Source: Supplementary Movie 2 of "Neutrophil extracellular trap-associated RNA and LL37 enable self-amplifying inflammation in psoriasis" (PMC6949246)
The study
The authors isolate neutrophils from human blood and test how they respond to nucleic acids, alone or bound to the antimicrobial peptide LL37, which is abundant in psoriatic skin.

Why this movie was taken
It shows living neutrophils from one healthy donor (one of six) stimulated with complexes of RNA and LL37; companion movies show unstimulated cells and cells given PMA. Live imaging was used to check for artefacts of fixing and staining. Four panels, left to right: DNA (Hoechst 33342, blue, nuclei), RNA (SYTO RNAselect, green; the dye may not by itself separate the cells' RNA from the added RNA), and two transmitted-light views labelled BF and DIA. The red outline around the RNA panel is probably from the software. Widefield, x40 objective. Imaging began right after the stimulus was added, one picture every 3 min; the legend says 3 h in total, the methods at least 2 h. No clock or scale bar is visible.

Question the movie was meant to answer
Do the DNA signal, the RNA signal and the appearance of the cells change after this stimulus, and if so when and where?

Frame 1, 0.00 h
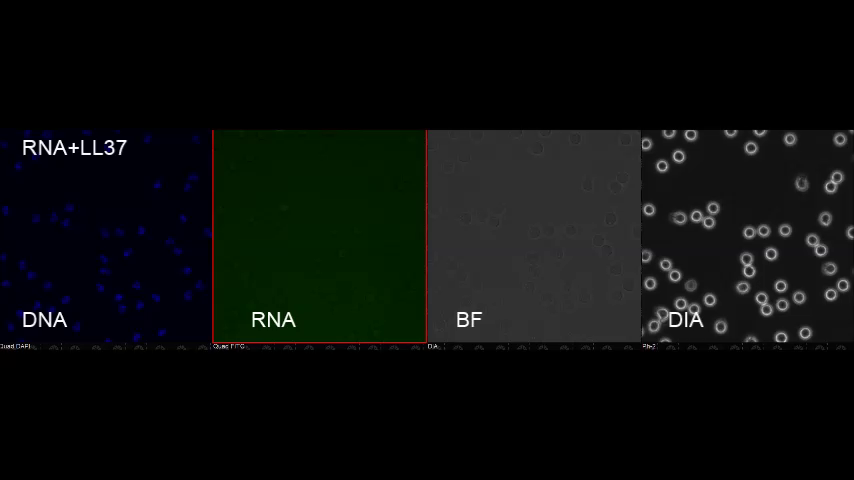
These are human blood neutrophils, short-lived phagocytes with a compact lobed nucleus and a cytoplasm packed with granules of proteases and antimicrobial proteins, including the precursor of LL37. They normally circulate as rounded cells, then adhere, spread and crawl when activated, and they can engulf targets, degranulate or expel chromatin as neutrophil extracellular traps (NETs). RNA alone is quickly degraded and poorly taken up. From other work, cationic LL37 condenses and shields it and carries it into endosomes, where human neutrophils can sense it, probably through TLR8. The experiment asks whether that leads to activation and perhaps NET release, which would itself supply more nucleic acid and LL37.

Just after the complexes were added, most cells are still resting or only loosely settled: they are round and refractile, with smooth, bright phase rims and no obvious leading edge. A few are already dimmer or irregular, so they may be flattening, starting to adhere, or damaged during isolation. Hoechst, which enters live and dead cells alike, marks small, separate nuclei, with no chromatin spread between cells. The RNA dye barely rises above background, so neither cellular RNA nor bound complexes are clearly detectable yet; slow dye loading could contribute.

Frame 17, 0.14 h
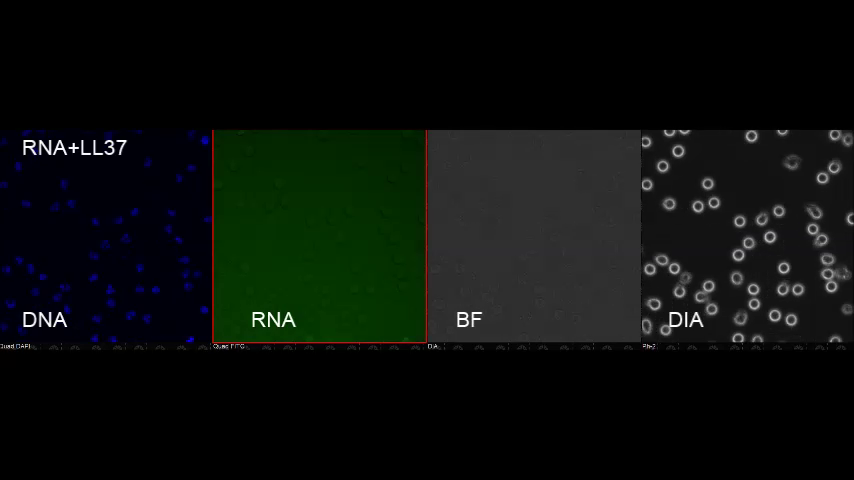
A minority of neutrophils are starting to adhere and change shape, while most remain round. The cell near the upper right, already irregular at the start, has flattened into a broader, dimmer outline. A neighbour below it has elongated, and a few others have lost their smooth rims. This probably reflects integrin-mediated adhesion and actin remodelling, which can begin within minutes. Contact with the dish or isolation stress could cause the same change, so it cannot yet be credited to RNA-LL37. Many round cells have also shifted without forming a leading edge, which suggests loose attachment and passive drift more than crawling.

Hoechst still marks small, separate nuclei, so no chromatin release is visible. The RNA-dye signal dipped and then rose across the whole field, including between cells. That points to background, from free dye, dissolved complexes or illumination, with only very faint cell-associated signal; uptake of the complexes is not shown.

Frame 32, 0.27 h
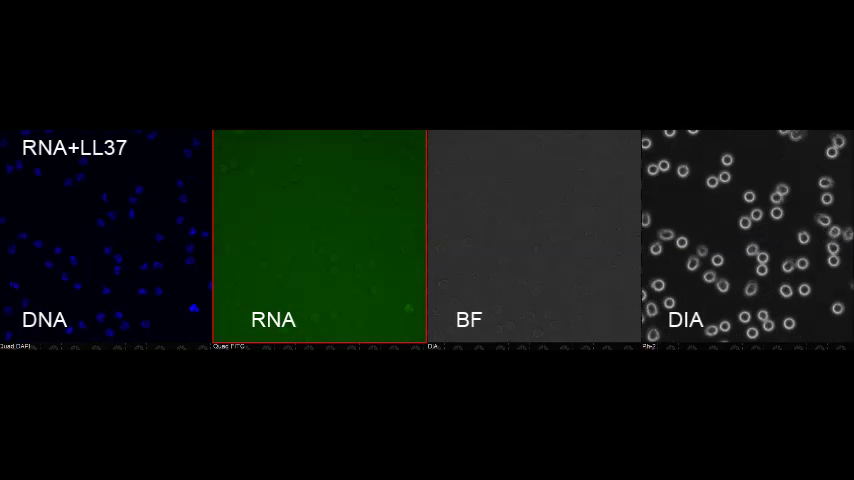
More neutrophils are now leaving the rounded resting state. One elongated cell has lengthened further, and a neighbour with a smooth rim has grown a blunt bulge. Another cell's faint extension has largely pulled back. Such lopsided, partly reversible protrusions suggest actin-driven probing of the dish before firm spreading, though many cells remain round. Almost the whole group has shifted together, so this displacement is mainly flow or stage drift, with no clear directed crawling.

A single cell near the lower right has a stronger, broader Hoechst signal and RNA-dye signal at the same place. A body with both signals was just visible at the lower edge eight minutes ago, and the distance fits the shared upward drift, so it probably came in already labelled. A round, bright phase outline lies there, so this looks like a cell that still holds its contents. It may take up more dye because it is damaged, or carry bound complexes; RNA-dye signal alone cannot distinguish these. The other nuclei remain small and separate, so widespread chromatin release has not begun.

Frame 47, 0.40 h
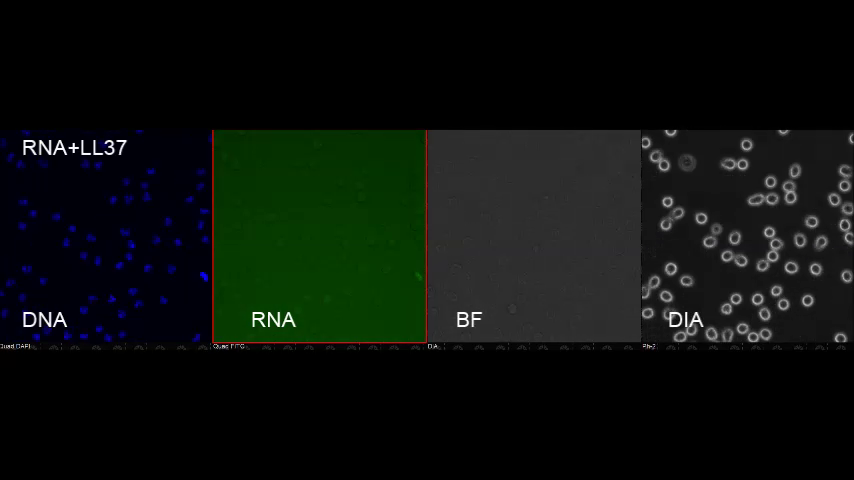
More neutrophils are now probing their surroundings, though individual cells switch on and off instead of spreading steadily. In a pair that was smooth and round, one cell has probably stretched into an oblong and its neighbour's rim has roughened; a nearby round cell has become oval. Meanwhile two cells with faint bulges have largely pulled theirs in. Such reversals favour dynamic actin and cortical tension over one-way swelling or collapse. The stimulus could be priming them, but settling on the dish remains an alternative. Their shared displacement is still mostly drift.

The strongly Hoechst-positive body has shifted roughly with its neighbours and is probably the same one. Its DNA and RNA-dye signals now look elongated together, consistent with a damaged cell or a nucleic acid clump; a single stretched body is not enough to call a NET. Elsewhere nuclei remain compact and separate. The RNA-dye background has fallen slightly, without clear accumulation in most cells. A broad, faint ring near the top is probably a floating, out-of-focus cell.

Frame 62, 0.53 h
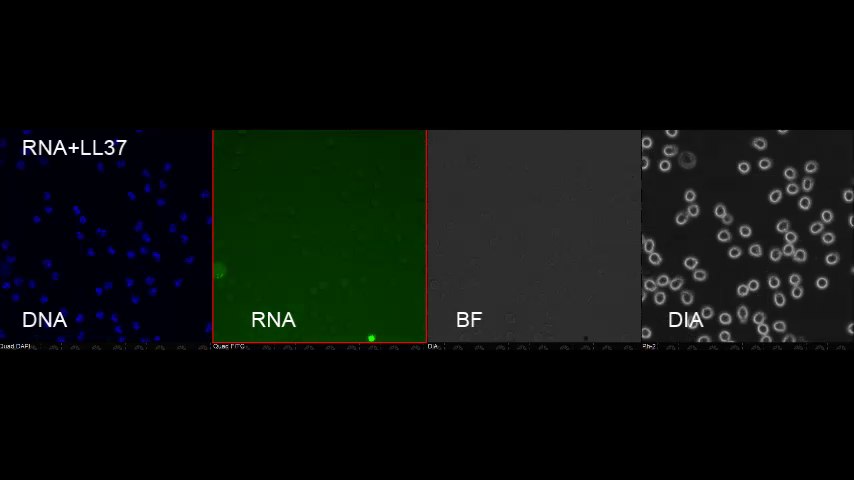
Most neutrophils are still in a loosely attached, probing phase, and none has clearly committed to spreading. An elongated cell has apparently shortened into an oval, and its cluster has loosened, with two touching neighbours now apart; other cells have become angular or rough-edged. Changing cortical actin tension and weak adhesion would explain this. The broad faint ring stayed nearly in place while the other cells moved between one and two diameters, so it may be a firmly stuck, damaged cell instead of a floating one, and the common shift is not simply stage drift.

Two RNA-dye sources have appeared at the field's edges: a pale, cell-sized disc over a weak, broad Hoechst haze, suggesting a permeable or swollen cell, and a small intense body that is dark in transmitted light, perhaps an RNA-LL37 aggregate or dead debris. Both may have drifted in, as the earlier Hoechst-bright body probably drifted out. Other nuclei remain compact, without visible NET release.

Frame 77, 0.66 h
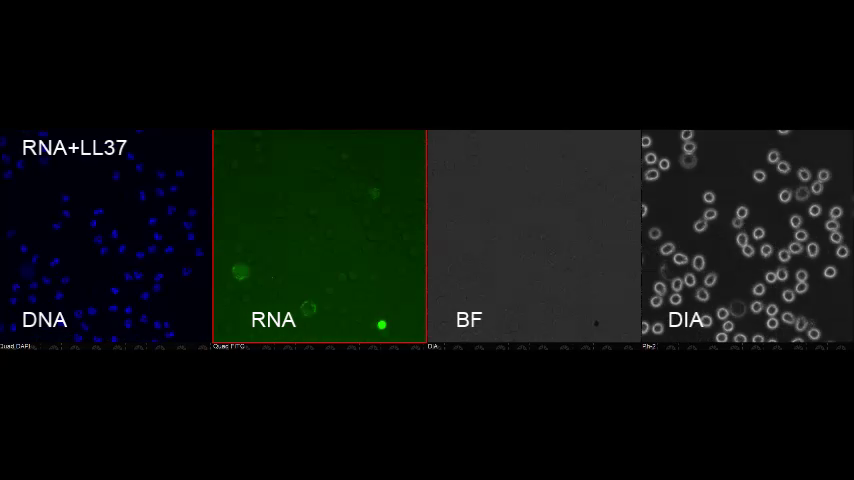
A few neutrophils are now diverging sharply from the rest: they look swollen and pale, and they carry RNA-dye signal. The pale disc near the left edge has become patchy over a weak Hoechst haze nearly twice as wide as an intact nucleus. A second cell, low in the field, is an enlarged, very faint phase outline with a speckled RNA-dye rim, yet its nucleus is still compact and bright. A third, smaller signal overlies a dim cell near the upper right. Lost phase contrast suggests diluted or leaked cytoplasm, and the rim is probably dye or RNA-LL37 bound at a failing membrane. The contrast between the first two suggests that the envelope can change before the nucleus does. Chromatin decondensing inside the first cell would fit an early NET-like step, but LL37 toxicity or ordinary lysis would look similar.

The intense body moves differently from the cells and has a compact Hoechst spot, so it is probably loose dead material or an aggregate holding some DNA, unless it is autofluorescent. The stationary ring near the top lacks clear RNA-dye signal, so paleness alone does not predict labelling. Most neutrophils remain bright-rimmed, with compact nuclei.

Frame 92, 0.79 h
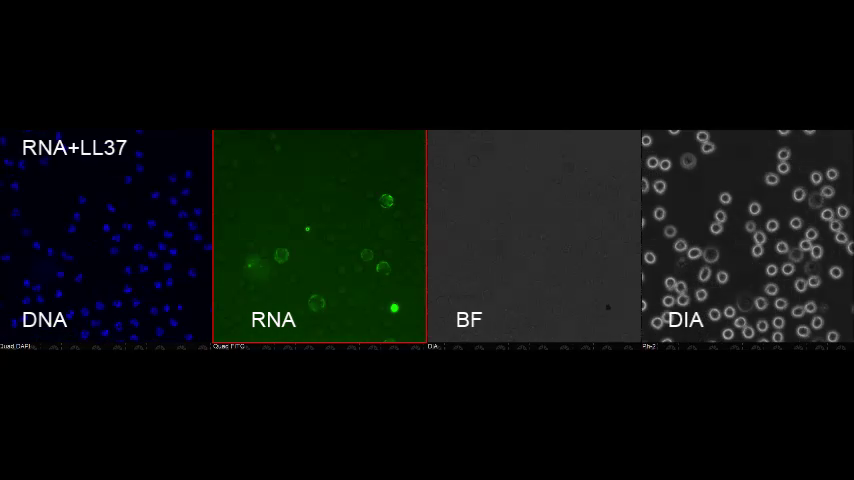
Neutrophils are now failing one at a time, and one does so in view. Beside a small cluster, a bright-rimmed oval cell has become an enlarged, pale disc within about eight minutes, while its neighbours kept their shape and relative places. Its nucleus is still compact, only slightly wider than before, so envelope and cytoplasm have changed ahead of chromatin. Swelling with lost phase contrast suggests membrane permeability and diluted cytoplasm; the patchy rims, now on about five cells, could be cellular RNA or bound RNA-LL37.

The first pale cell, on the left, has gone further and spilled its chromatin. Its phase outline has broken into remnants, and beside the shrinking RNA-dye disc a joint RNA-dye and Hoechst cloud has opened, about one and a half intact cells wide and without a cell body in phase. Fainter but wider DNA is what unfolding and escape would give, as in a diffuse NET; release after ordinary lysis or LL37 damage remains possible. Most neighbours keep bright rims and compact nuclei, so cells respond asynchronously.

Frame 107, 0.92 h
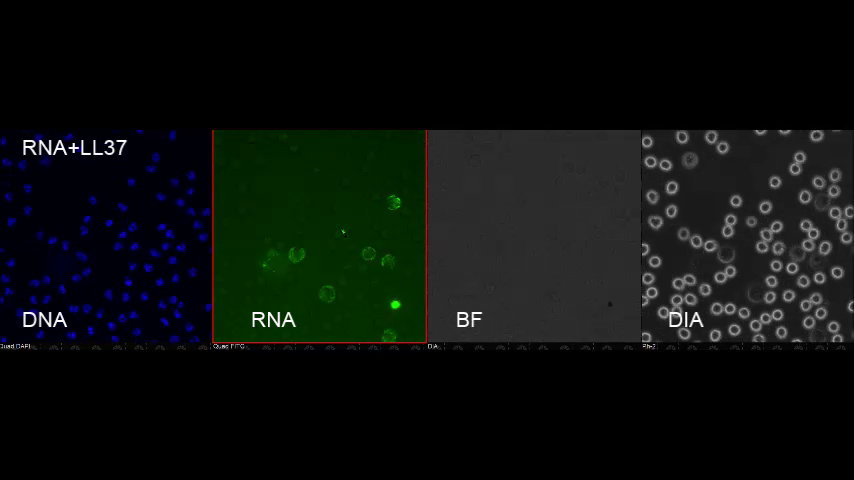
The neutrophils that have already failed now show two different end states, while few, if any, new cells join them. The ruptured cell has left a persistent cloud: its Hoechst haze is as strong as before, and its RNA-dye haze has widened by nearly half without fading, with bright specks along one side and almost no cell body in phase. Soluble contents set free in open medium should have dispersed within minutes, so DNA and RNA are probably held together in a loose gel. That fits a diffuse NET better than simple leakage, although chromatin spilled by lysis would also gel.

The pale cell that transformed beside the cluster is different. Its RNA-dye shell is slightly wider, its phase rim thinner, and its nucleus still compact. The ghost low in the field likewise keeps a fairly compact nucleus inside its labelled rim. Loss of the normal phase rim is therefore not yet nuclear failure. A new labelled ghost at the lower edge may have drifted in. Most neutrophils stay bright-rimmed with compact nuclei; one oval cell has apparently rounded up and another has a small bulge.

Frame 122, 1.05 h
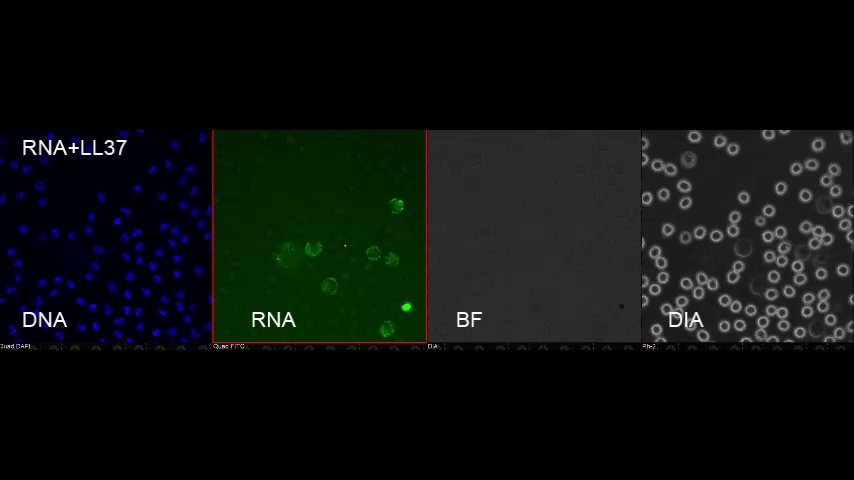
The failed neutrophils keep changing from inside, although no new cell visibly fails over these eight minutes. The ghost low in the field is the first pale shell whose nucleus is loosening: its Hoechst signal is a little wider and dimmer than eight minutes ago, while its RNA-dye rim keeps the same size. The ghost that transformed in view still has a compact nucleus and a patchy rim, with a fainter upper phase edge. Shell and nucleus therefore change on different clocks in different cells.

The ruptured cell's cloud persists in both the DNA and RNA signals. It moved together with the adjacent ghost while nearby intact cells shifted less, as a weakly anchored gel would. Its Hoechst signal forms no strands, but a NET that has not been stretched by flow could look like a diffuse cloud, so this remains a plausible NET or lysed chromatin.

Most neutrophils remain bright-rimmed with compact nuclei; one bulge has retracted, and the dim round cells have not progressed, so dimness alone does not predict imminent failure. The intense body drifts in a different direction from the cells and is only loosely held.

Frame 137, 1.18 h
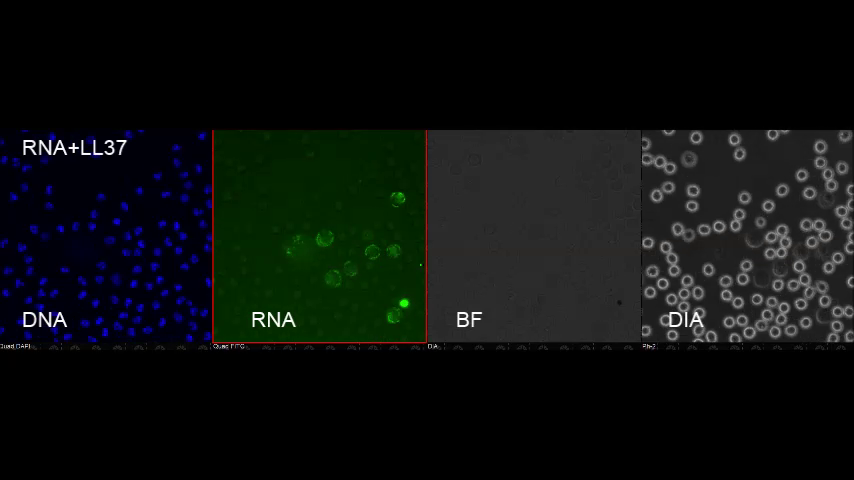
Neutrophil failure has resumed: at least one more cell has probably become a ghost after the lull. Beside the faintest ghost in the lower centre, a bright-rimmed round cell is no longer seen, and at about its expected place lies an enlarged pale outline with a new RNA-dye rim. Exchange by drift is not excluded. The change took less than eight minutes and the cell had shown no spreading, which fits abrupt membrane permeabilization followed by swelling. Local LL37 toxicity is a plausible cause, but a lytic NET pathway could also begin this way.

In the faintest ghost, the nucleus keeps loosening: it is now about half as wide again as an intact one and clearly dimmer, with its total Hoechst signal not reduced. Chromatin is spreading out and not leaving. The ghost that transformed in view has a slightly larger RNA-dye shell but its nucleus has not changed, so the lag is not the same in every cell. The ruptured cell's DNA and RNA-dye cloud is as wide as before, again travelling with that ghost. Most neutrophils remain round, with compact nuclei and no DNA strands.

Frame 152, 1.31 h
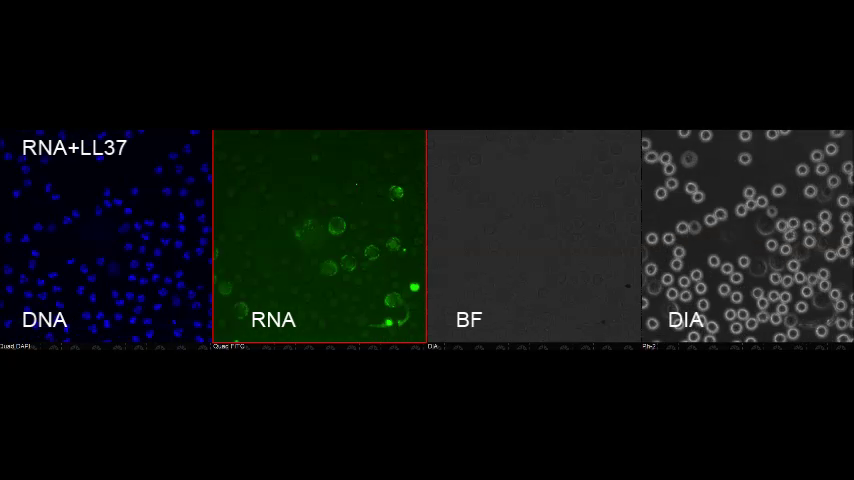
New extracellular material lies among the neutrophils: near the lower right, an intense RNA-dye clump with a drawn-out tail overlies a thin streak and lumpy debris in phase. Hoechst marks the clump as a compact spot, but only a trace follows the tail, many times weaker than a nucleus. A sheared dead cell, an RNA-LL37 aggregate that has picked up some DNA, or an RNA-rich NET-like strand would all fit. Nearby cells shifted upward, so it probably drifted in from the edge already formed.

Inside the older ghosts, chromatin keeps unfolding. In the low one, the nucleus is now about twice the width of an intact nucleus and less than half as bright; in the one that transformed in view it has just begun to widen, about half an hour after its phase rim was lost. Ions and granule proteases reaching the nucleus could cause this slow loosening.

Three pale RNA-dye outlines have appeared toward the lower left and left edge; those at the edge may have drifted in, but the innermost may be newly permeabilized. The ruptured cell's DNA and RNA-dye cloud persists. Most neutrophils remain round, with compact nuclei.

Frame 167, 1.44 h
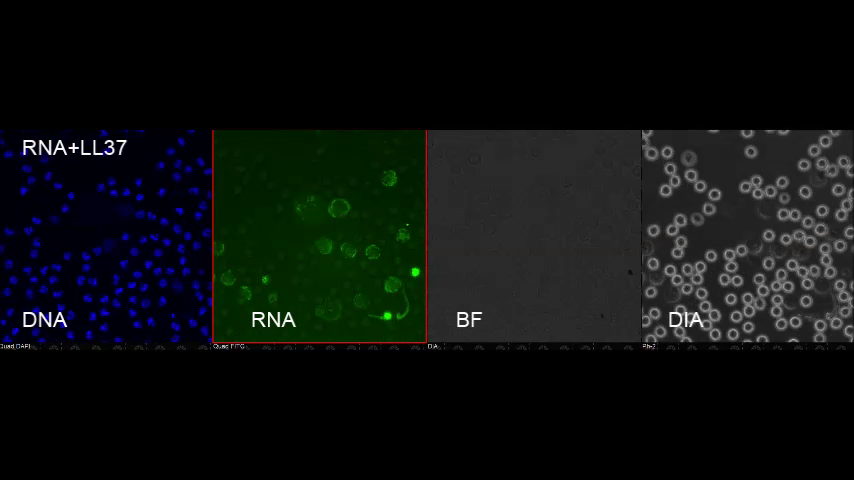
The neutrophil that transformed in view is now losing its nuclear order, roughly 40 minutes after its phase rim was lost. Its Hoechst signal has become more than half as wide again and half as bright in eight minutes, while its strong RNA-dye rim has moved outward. In other work, PMA-driven chromatin likewise swells within minutes until it meets the membrane (PMC6138659). Here the swelling comes long after the envelope changed, so lysis followed by decondensation is as plausible as NETosis.

A few more cells carry RNA-dye signal, including one pale outline at the lower right centre that is probably newly permeabilized. Two further outlines in the lower centre overlie cells that keep bright rims, with no pale shell of their own in phase; they are more likely floating bodies above the cell layer. A small intense spot toward the lower left could be an aggregate or debris.

The strand now arcs well above its clump, with a faint streak in phase and only a trace of Hoechst, and flow may be drawing out sticky, partly anchored material. The ruptured cell's DNA cloud has thinned and spread to more than two cell widths. Most neutrophils stay intact.

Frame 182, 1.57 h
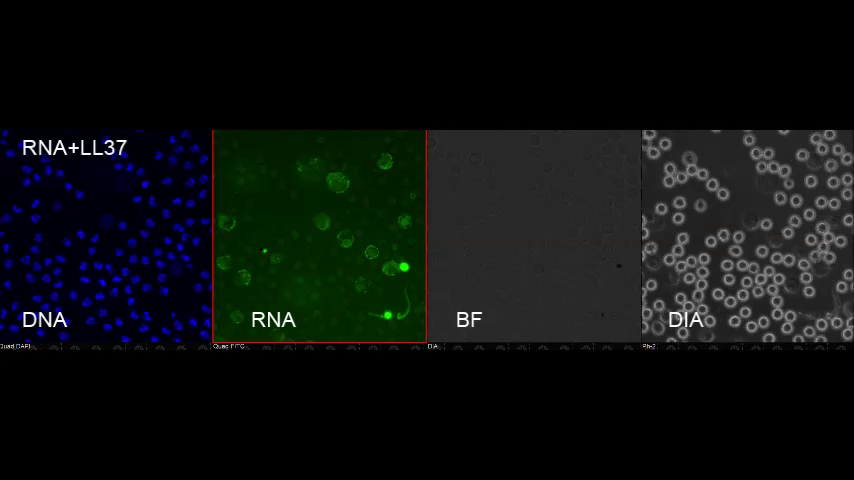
In the neutrophil that transformed in view, chromatin now fills most of the shell. Its Hoechst signal has gone from a broad nucleus to a faint, flat patch, the RNA-dye outline has widened to nearly twice an intact cell, and the phase rim is almost gone. Swelling chromatin pushing out a weakened envelope would explain all three; in PMA-treated neutrophils chromatin fills the cell in this way before the membrane breaks and the NET is released (PMC6138659). The RNA-dye signal is now patchy throughout, so RNA or RNA-LL37 may be mixing with the DNA. Release is not seen, and lysis with decondensation could end the same way.

Few, if any, intact cells clearly join the failing ones. The two older ghosts moved about twice as far as nearby intact cells, and the ruptured cell's cloud farther still, so shells and gel are weakly anchored. By contrast, the extracellular clump has hardly moved, while its strand has changed curve: a tethered, flexible material with only a trace of Hoechst. The separate intense body now touches a ghost, probably by drift. Most neutrophils remain round with compact nuclei, and the dim round cell in the upper field has still not lysed.

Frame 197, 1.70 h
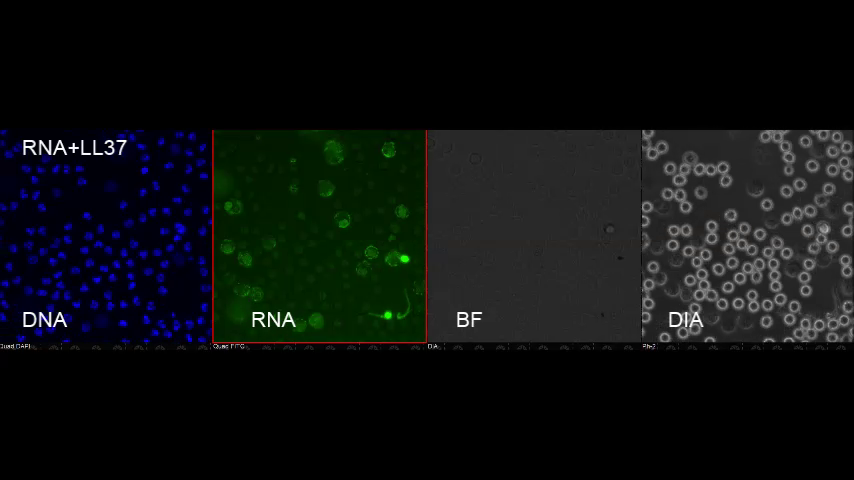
A second cloud of nucleic acid now lies among the neutrophils, while the majority stay intact. Low on the left is a wide RNA-dye haze with a faint Hoechst haze and no cell body in phase, so probably released chromatin with RNA, though a body far out of focus is possible. Just above it, two touching pale cells carry patchy RNA-dye signal. One labelled ghost already lay in this area eight minutes ago, and a caption hides the place where another could have been, so no more than part of this group is likely to be newly failed. Another labelled cell near the lower edge may simply have drifted in.

The ghost that transformed in view is being carried out of the field, farther than most intact cells, with almost no phase outline. A neighbouring ghost shows a clearer lower rim but keeps its wide, dim nucleus, so rim contrast is a poor guide to how far a cell has gone. Intact cells have slid up and packed beside the stationary pale cell, which supports its firm adhesion and their weak attachment. The extracellular strand is extended again from its unmoved clump, as expected of flexible, tethered material pulled by flow. Most nuclei remain compact.

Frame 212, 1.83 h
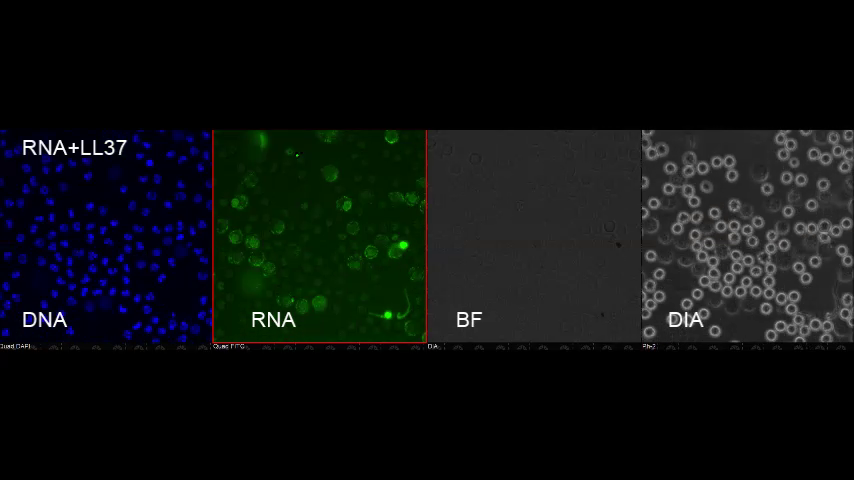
Neutrophils continue to fail one by one, and one transformation is fairly traceable. Within the cluster beside the stationary pale cell, a bright-rimmed neutrophil has become a pale, granular ghost with faint RNA-dye patches while its neighbours kept their arrangement. Drift is therefore unlikely to explain it, and abrupt membrane permeabilization fits well. Other newly labelled discs in the lower left and centre right probably reflect the same process, although those at the edges may have drifted in. About four in five cells still have bright rims.

Several RNA-dye-positive cells have broader, dimmer Hoechst signal than intact neighbours, which nuclear swelling or chromatin decondensation would explain, as in NET formation or ordinary lysis. DNA is not confined to cells: the cloud low on the left is plain in both dyes, wider than an intact cell, without a phase body, and intact neighbours lie around it and not in it. A soft chromatin gel that excludes cells would look like this, and so might a NET not yet drawn into strands. The tethered strand has hardly changed, and a new blurred, elongated RNA-dye body near the top is probably floating aggregate or debris.

